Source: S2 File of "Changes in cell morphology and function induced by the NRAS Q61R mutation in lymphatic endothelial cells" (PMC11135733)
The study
The authors use lentivirus to express NRAS carrying the Q61R mutation, found in patients with kaposiform lymphangiomatosis, in cultured human dermal lymphatic endothelial cells (HDLECs, from juvenile foreskin), and compare their form and behaviour with wild-type NRAS HDLECs.

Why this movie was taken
It is the NRAS Q61R time-lapse of the tube formation assay; a companion movie shows NRAS wild-type cells. Cells were plated on a thin layer of Geltrex (a basement membrane gel) at 10,000 cells per well of a 96-well plate, in EBM2 medium at 37°C. No drug is mentioned for this movie. Single panel, green fluorescence: the mutant cells are described as fluorescent and were made with an AcGFP vector (GFP-fused NRAS Q61R), so green most likely marks the mutant cells. The methods give one image every 5 min during a 20 h assay; the exact time span of the file is not stated and no clock is visible in the two frames supplied. No scale is given.

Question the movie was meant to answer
How do HDLECs expressing NRAS Q61R arrange themselves on the gel over time?

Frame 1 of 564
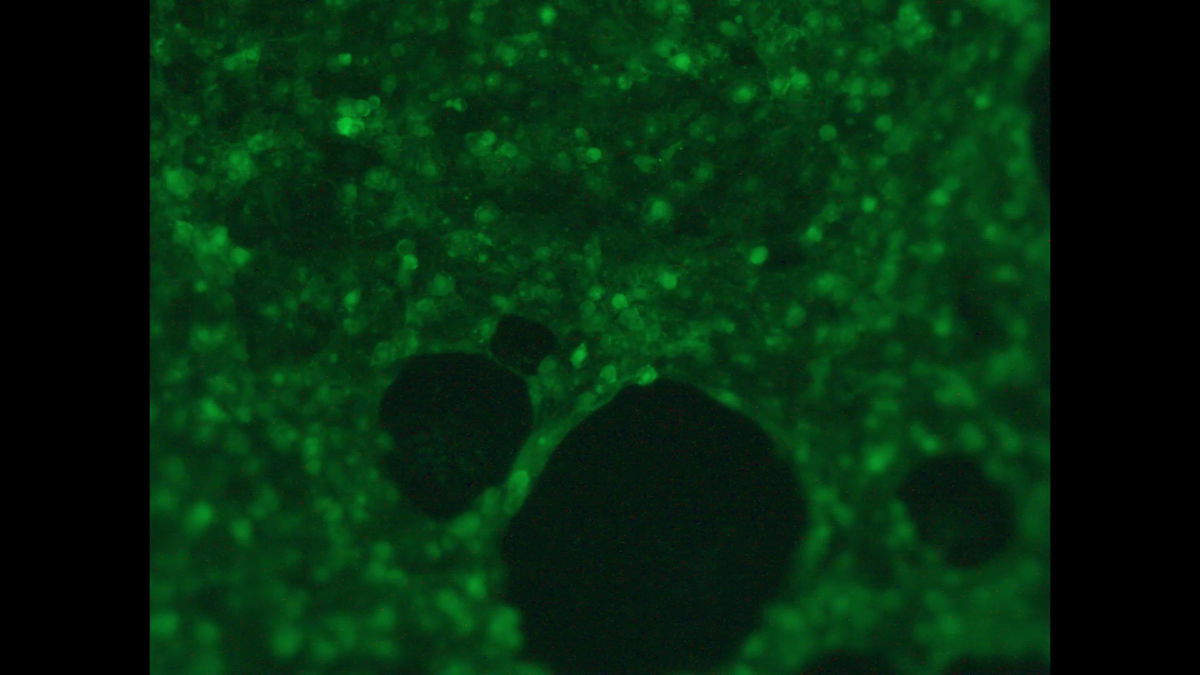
Lymphatic endothelial cells carrying NRAS Q61R have been placed on a basement membrane gel, and the AcGFP signal most likely marks the cells that express the mutant protein. On such gels, endothelial cells normally attach through integrins, pull on the laminin-rich matrix with actomyosin, and gather into cords that enclose cell-free spaces, a model of vessel assembly. RAS normally switches off by hydrolysing GTP. Q61R cripples that step, so in other cells NRAS stays active and drives the MAPK and PI3K pathways, which influence survival, shape and motility. The experiment asks whether cells under this constant signal still build and keep a network.

At the start of the file the cells are already organised beyond a fresh scatter: they form a dense, nearly continuous layer, with many rounded, brighter cells over or among dimmer, apparently spread ones. Several cell-free gaps interrupt it, and between the two largest a narrow bridge of elongated, aligned cells holds the layer together. The gaps' smooth, curved edges suggest that the cells bordering them are under tension, probably because the layer has pulled back, though uneven seeding or irregular gel could also have left bare patches. Whether the gaps grow will help separate these. Part of the layer is out of focus, so individual cell shapes are uncertain there.

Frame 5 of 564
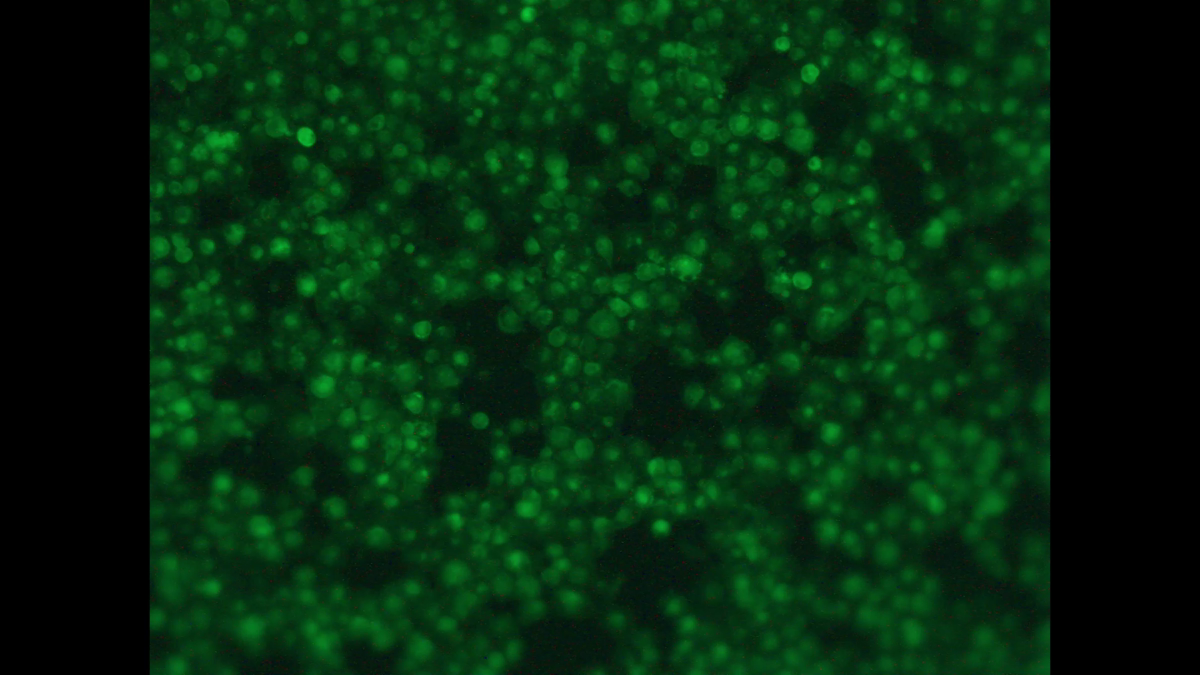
The mutant lymphatic endothelial cells now look freshly settled on the gel. Most are rounded and separate or loosely clustered, few are clearly spread, and none form cords. Their integrins have probably only begun to engage laminin, so the cells have not yet flattened or built up much shared pull on the matrix or one another. The cell-free patches are small and ragged, with isolated round cells inside some of them, as expected from uneven settling rather than from a tensed layer.

This is not a biological reversal: the whole arrangement changes at once, no cell can be traced across the change, and a stretched bridge would not dissolve into evenly scattered cells this way, so the file has cut to another time or field. My first note was therefore wrong to treat the opening picture as the start; it is probably a later stage. If so, large smooth gaps should develop from this scattered state, which would favour active retraction over uneven seeding.

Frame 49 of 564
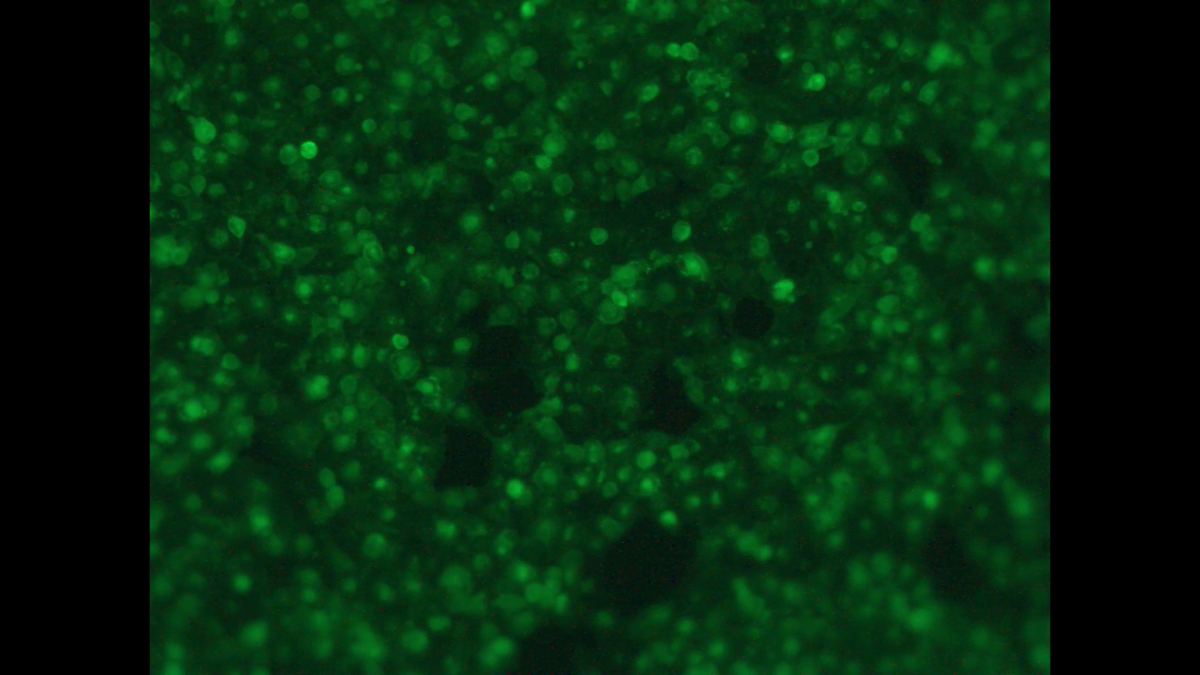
The mutant lymphatic endothelial cells are spreading and joining into a sheet rather than sorting into cords. Many small cell-free patches have filled with dim, thin cell material, and most mid-sized gaps have narrowed. This dim signal is probably flattened cell bodies rather than blur, because the remaining gaps stay dark with crisp edges. Some cells have become pointed or elongated, and early on cells closed the space between two neighbouring gaps, leaving a thin strand between them. Integrin engagement with laminin, with Rac-driven protrusion, probably powers this spreading; active NRAS may promote it through PI3K, but that cannot be judged from mutant cells alone. Many rounded, brighter cells remain, perhaps lying on the sheet or not yet spread.

The largest gap is the exception: cells fill its ragged arms, but its area ends within about a tenth of where it began, so spreading has rounded it without closing it. Gap borders thus became smoother without any clear enlargement, so my earlier reading of smooth edges as a sign of retraction was too strong: cells spreading and linking along a border can produce them too. Net retraction is not evident so far.

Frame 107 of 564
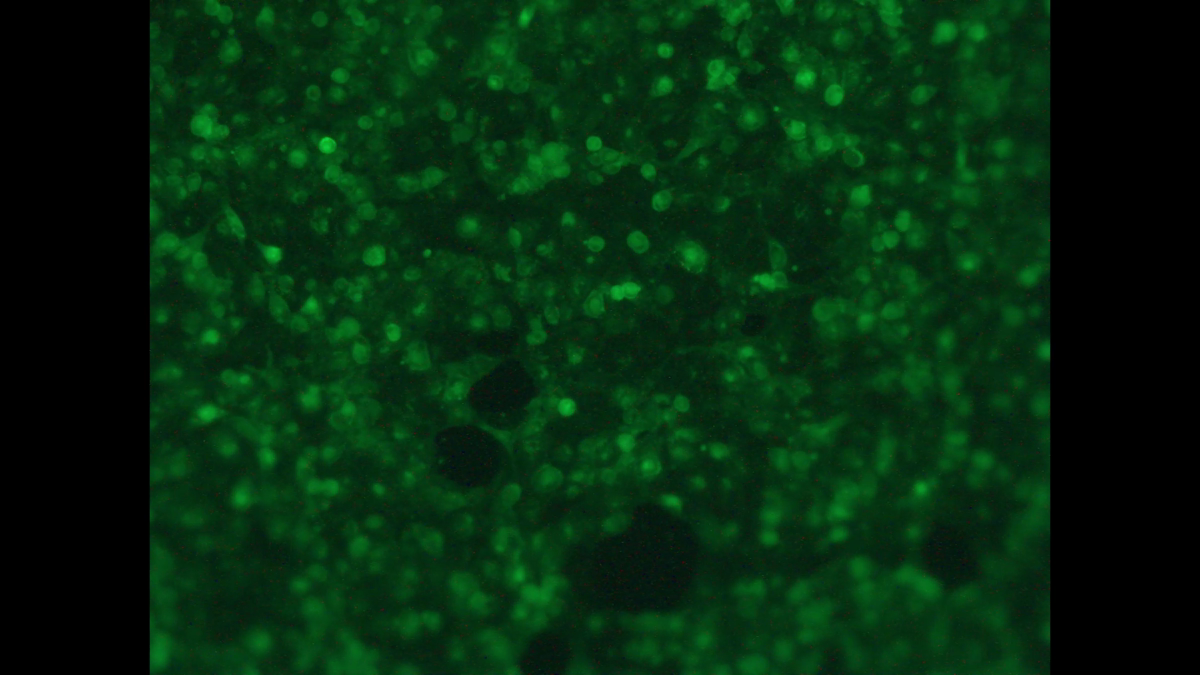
The mutant cell sheet now treats its gaps differently by size: cells close the small ones, while the largest has started to open. Thin, dim cell material fills the central gap and one high on the far side of the field, and nearly fills a third. Cells also cut across one of the paired gaps and fill the smaller part, leaving a rounder remainder. By contrast, the largest gap grows by roughly two-fifths in area, with most of the gain in the second half of the interval, and the lower paired gap first holds and then gains about 15%, as both become rounder.

Rounding together with growth suggests that bordering cells share tension along the edge, probably through actomyosin and cell–cell junctions, and that this pull already exceeds spreading at the largest hole while the two nearly balance at the next size down. Poor adhesion to bare gel inside the gaps could also stop cells from closing them. The strand between the paired gaps persists as a broader bridge of stretched cells.

Elsewhere some cells draw out into spindles, and rounded cells gather in clumps with dimmer sheet between. This could be early sorting, but no connected cord network has formed.

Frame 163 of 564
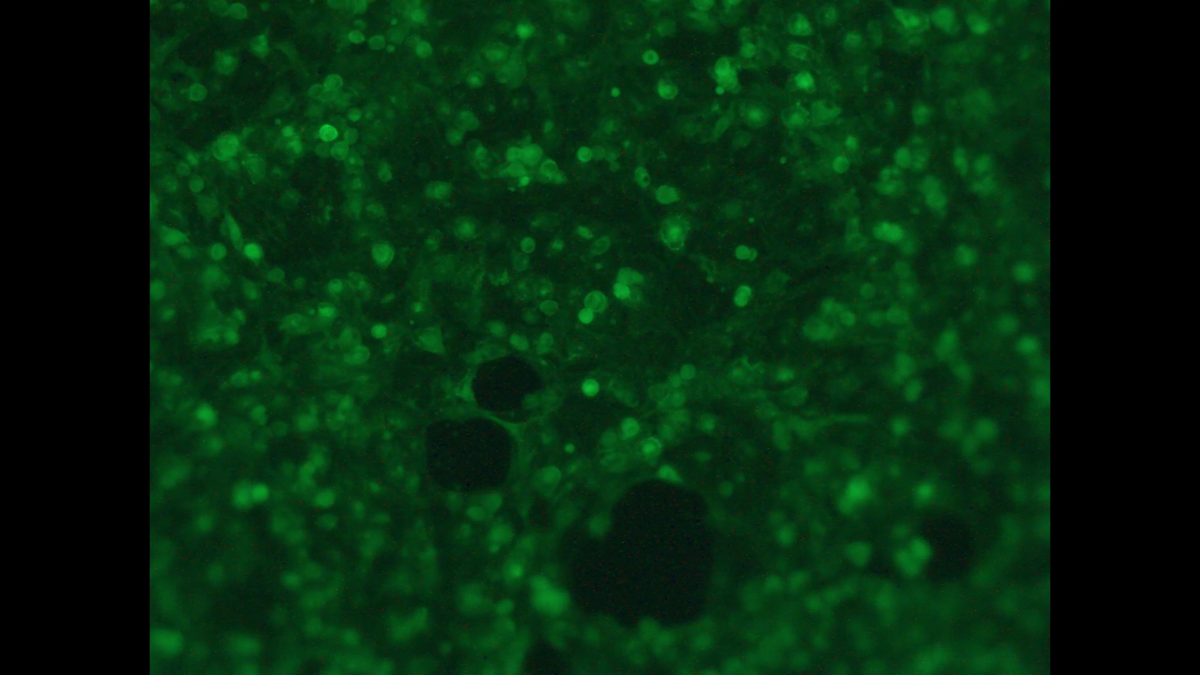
The mutant cell sheet pulls back from its larger holes faster than before, and the retraction has spread beyond the largest one. The largest gap and the lower of the paired gaps both widen steadily to roughly 1.6 times their earlier area, while the upper one swells slightly and then returns to its earlier size, and small remnants near the centre close. Actomyosin tension passed through cell–cell junctions probably now outweighs spreading at both of the larger edges; matrix remodelling or loss of adhesion could contribute.

The cells between the paired gaps are drawn into a thinner strand, as expected if an intact junction is stretched, here mainly by the lower hole as it grows. This supports reading the opening picture as a later stage.

Elsewhere a pointed cell beside a bright neighbour loses its processes and ends as a compact, rounded body, by detachment or early death perhaps. Other cells lengthen into spindles, but the sheet remains broad and has not become a cord network.

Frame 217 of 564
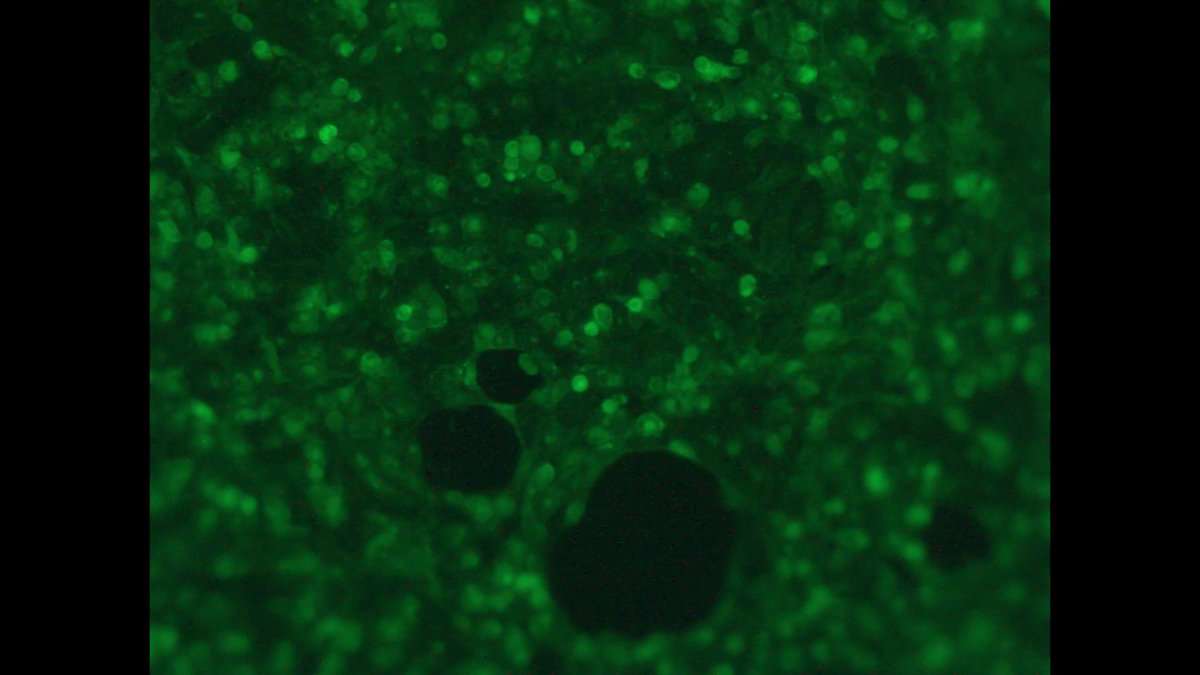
The mutant cell sheet keeps retracting, but only around its larger holes. The largest gap widens steadily, by roughly 1.7 times in area, and the lower of the paired gaps by about a third. The upper one loses about a fifth to a quarter of its open area as a rounded cell comes to bulge in from its edge, and the gap on the far side of the largest one changes little.

Around the largest gap, individual cells first jut inward, then the border smooths and its cells flatten along it. This suggests tension shared through junctions, probably by actomyosin, rather than cells leaving one by one; yielding gel or weak adhesion could help. The tissue between this gap and the lower paired gap is narrowing into a band of elongated cells, much like the opening picture's bridge, again consistent with that being a later stage. The strand between the paired gaps remains intact.

Away from the holes, a pair of rounded cells pivots without spreading, probably loosely held above the sheet. The sheet stays broad, without a cord network.

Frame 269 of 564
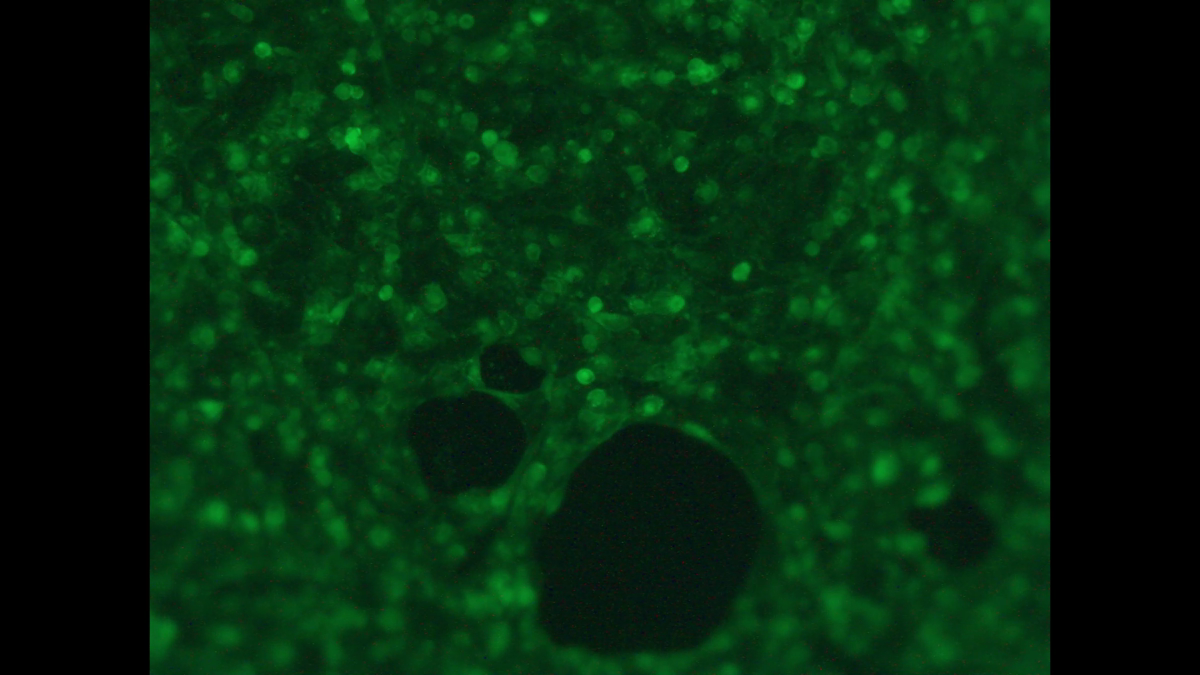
The mutant sheet keeps opening its largest hole, steadily and by about another half in area, while the lower paired gap grows less and the upper one shrinks slightly. A flattened cell on the largest rim travels outward with the edge, and a cell just behind it shifts the same way. This favours the border moving as a joined unit, probably under shared actomyosin tension, over rim cells dying or leaving one by one. The gel could also be carried along.

An inward-jutting cell is largely absorbed into the smoother rim, and the band toward the lower paired gap narrows into elongated, aligned cells, closer still to the opening picture's bridge. The strand between the paired gaps holds, so its junctions and adhesions withstand the pull.

Above the holes, some rounded cells flatten and lengthen, so spreading continues during retraction. The pivoting pair briefly separates but stays round, consistent with weak attachment. No cord network has formed.

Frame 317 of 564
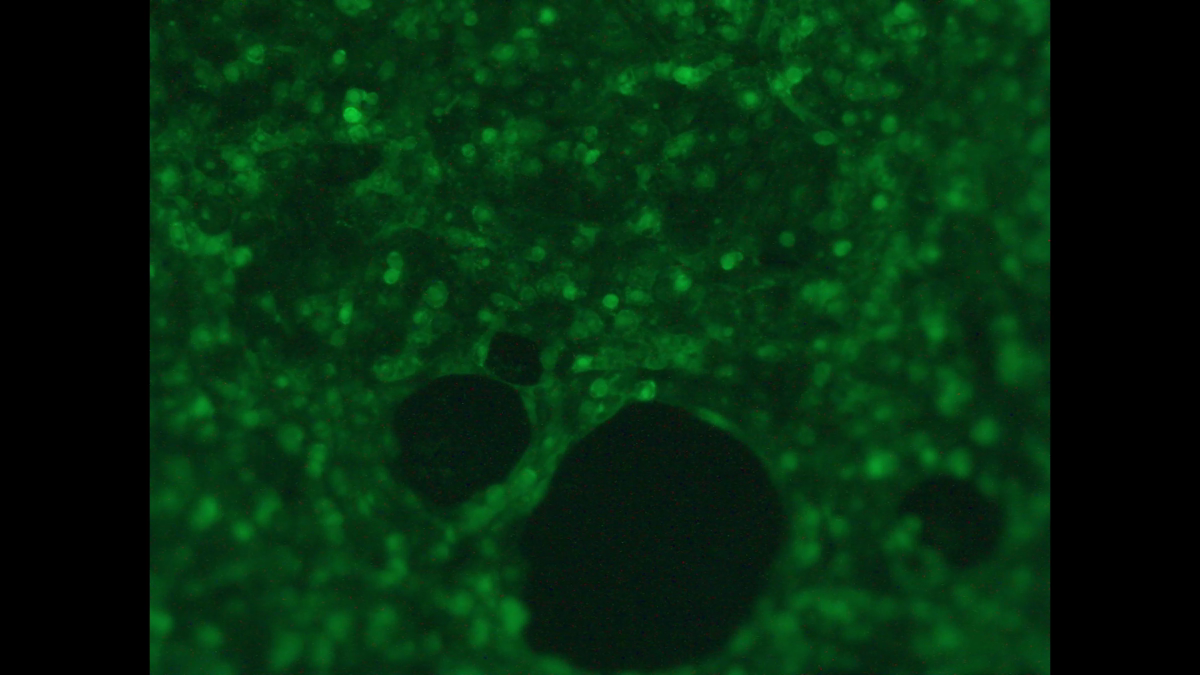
The mutant sheet is now retracting around more of its holes. The gap on the far side, nearly stable until now, widens by about half in area. The lower paired gap does much the same, while the largest grows steadily by roughly a third. The sheet's contractile pull probably now exceeds local spreading or adhesion at these edges too, although yielding gel remains possible.

Between the largest and lower paired gaps, the approaching borders compact the tissue into a narrow cord of elongated, aligned cells. Cord formation here thus looks like what remains between expanding holes, rather than separate cells finding each other. Tension along the band probably aligns the cells, and intact junctions keep them joined. The flattened rim cell again moves outward with its edge.

The upper paired gap does not grow and is displaced as its neighbour expands, while the thin strand between them holds. Away from the holes, cells remain crowded in a broad sheet with many rounded cells, so the cord is local and no network has formed.

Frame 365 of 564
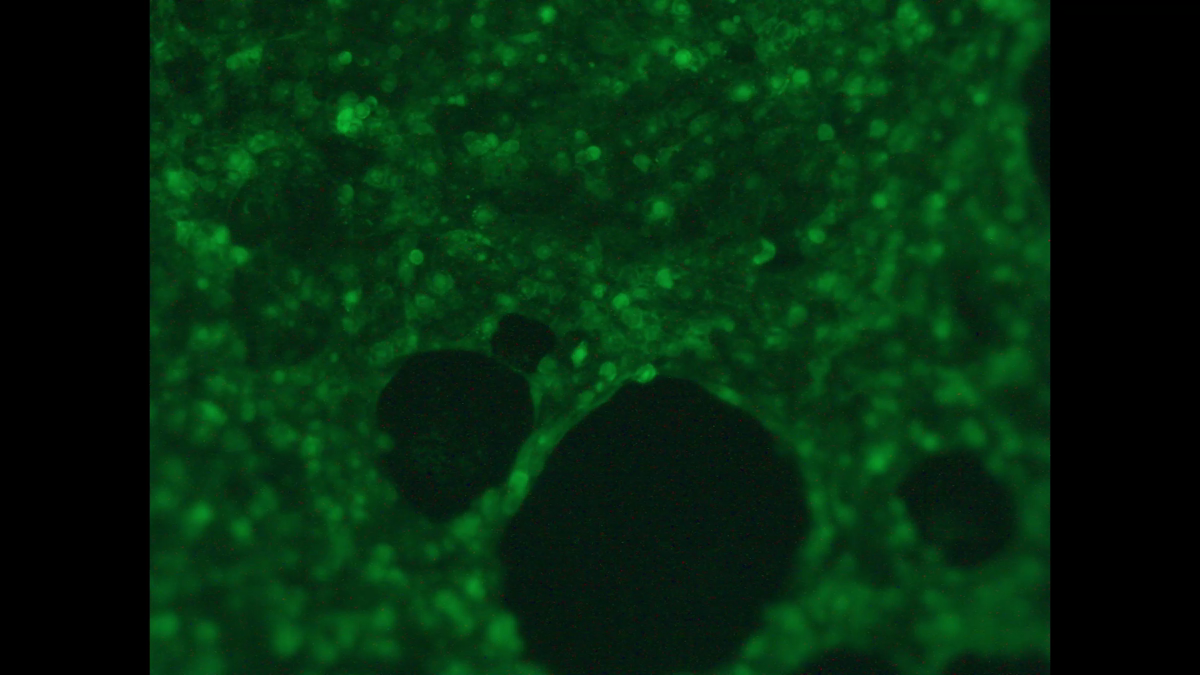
The mutant sheet keeps retracting, and the process now looks wider than a few neighbouring holes. The largest gap grows steadily by roughly a third in visible area, the lower paired gap by nearly half and the far-side gap by at least half. The upper paired gap, which had been shrinking, now reopens by about two-fifths and is also carried away from its growing neighbour. From mid-interval, further dark gaps enter at the side and lower margins of the field, probably holes expanding outside it.

The flattened rim cell and a rounded cell beside it move outward with the edge, again favouring a joined, contractile border. Between the largest and lower paired gaps, the cord thins to about one or two cells across without breaking, so adhesion holds as tension rises. The strand between the paired gaps fares less well: it becomes a faint thread, as if its last cells were being drawn out. The tissue toward the far-side gap narrows too, perhaps the start of a second cord.

The opening picture belongs here: the arrangement jumps by nearly two ordinary steps between frames 360 and 361, and that picture fits the gap.

Above the holes, two rounded cells approach and meet, while a bright body nearby pivots and ends crescent-shaped. Weakly attached cells thus remain mobile while the sheet below contracts, and most of the sheet is still no network.

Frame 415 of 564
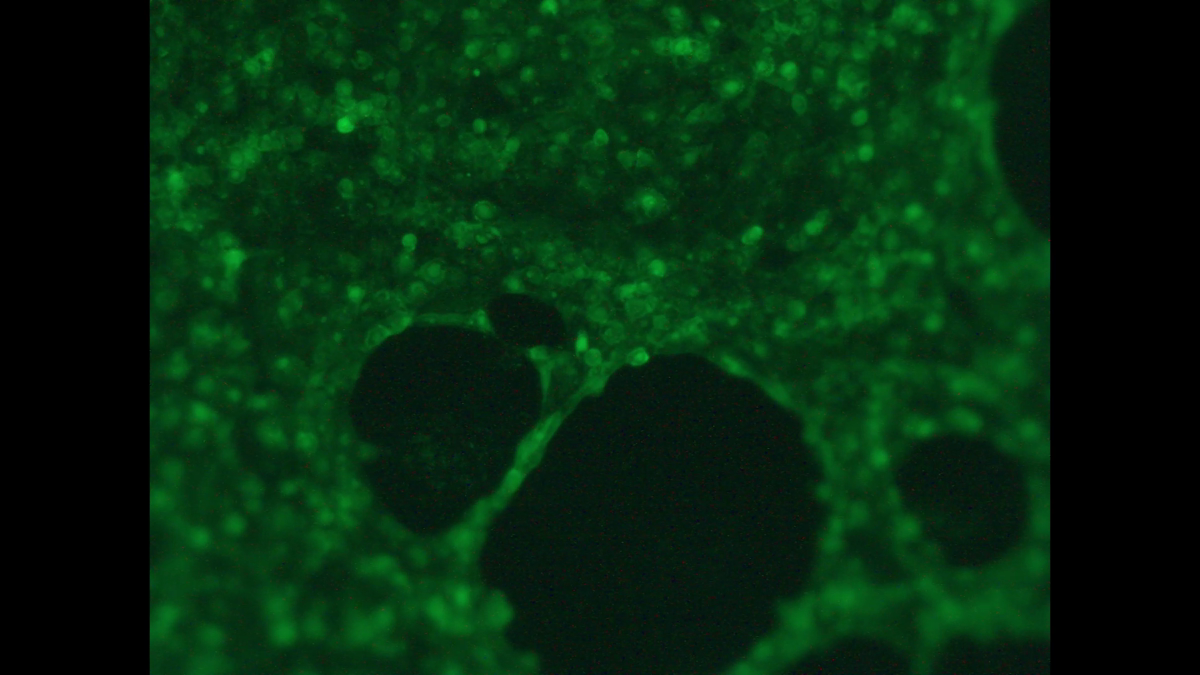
The mutant sheet is starting to turn into a local meshwork as several expanding holes squeeze the tissue between them, and its weakest link gives way. The strand between the paired gaps, already a thread, loses its continuity about a quarter to a half of the way through the interval: a pointed remnant is left on one side and a rounded cell on the other, with only dim speckle between. Its junctions or its grip on the gel probably failed under tension, though a very thin link could be too faint to see. The upper paired gap widens by about half as this happens.

The lower paired gap gains about two-fifths in area, the far-side gap nearly half and the largest about a fifth in view, while the gap at the side margin advances steadily behind a smooth, thick rim. Cells around the far-side, largest and bottom-margin gaps now form joined bands, supporting the earlier guess of a second cord and cords made by retraction.

The first cord lengthens and thins without breaking. Its upper end forks around a dim triangle, probably thinning cell material. Rim cells move outward with the largest edge, although a clump on its lower border lags, perhaps through stronger adhesion or less pull.

Above the holes, the bright body keeps pivoting with little net travel, and the crowded sheet persists, so retraction remains uneven.

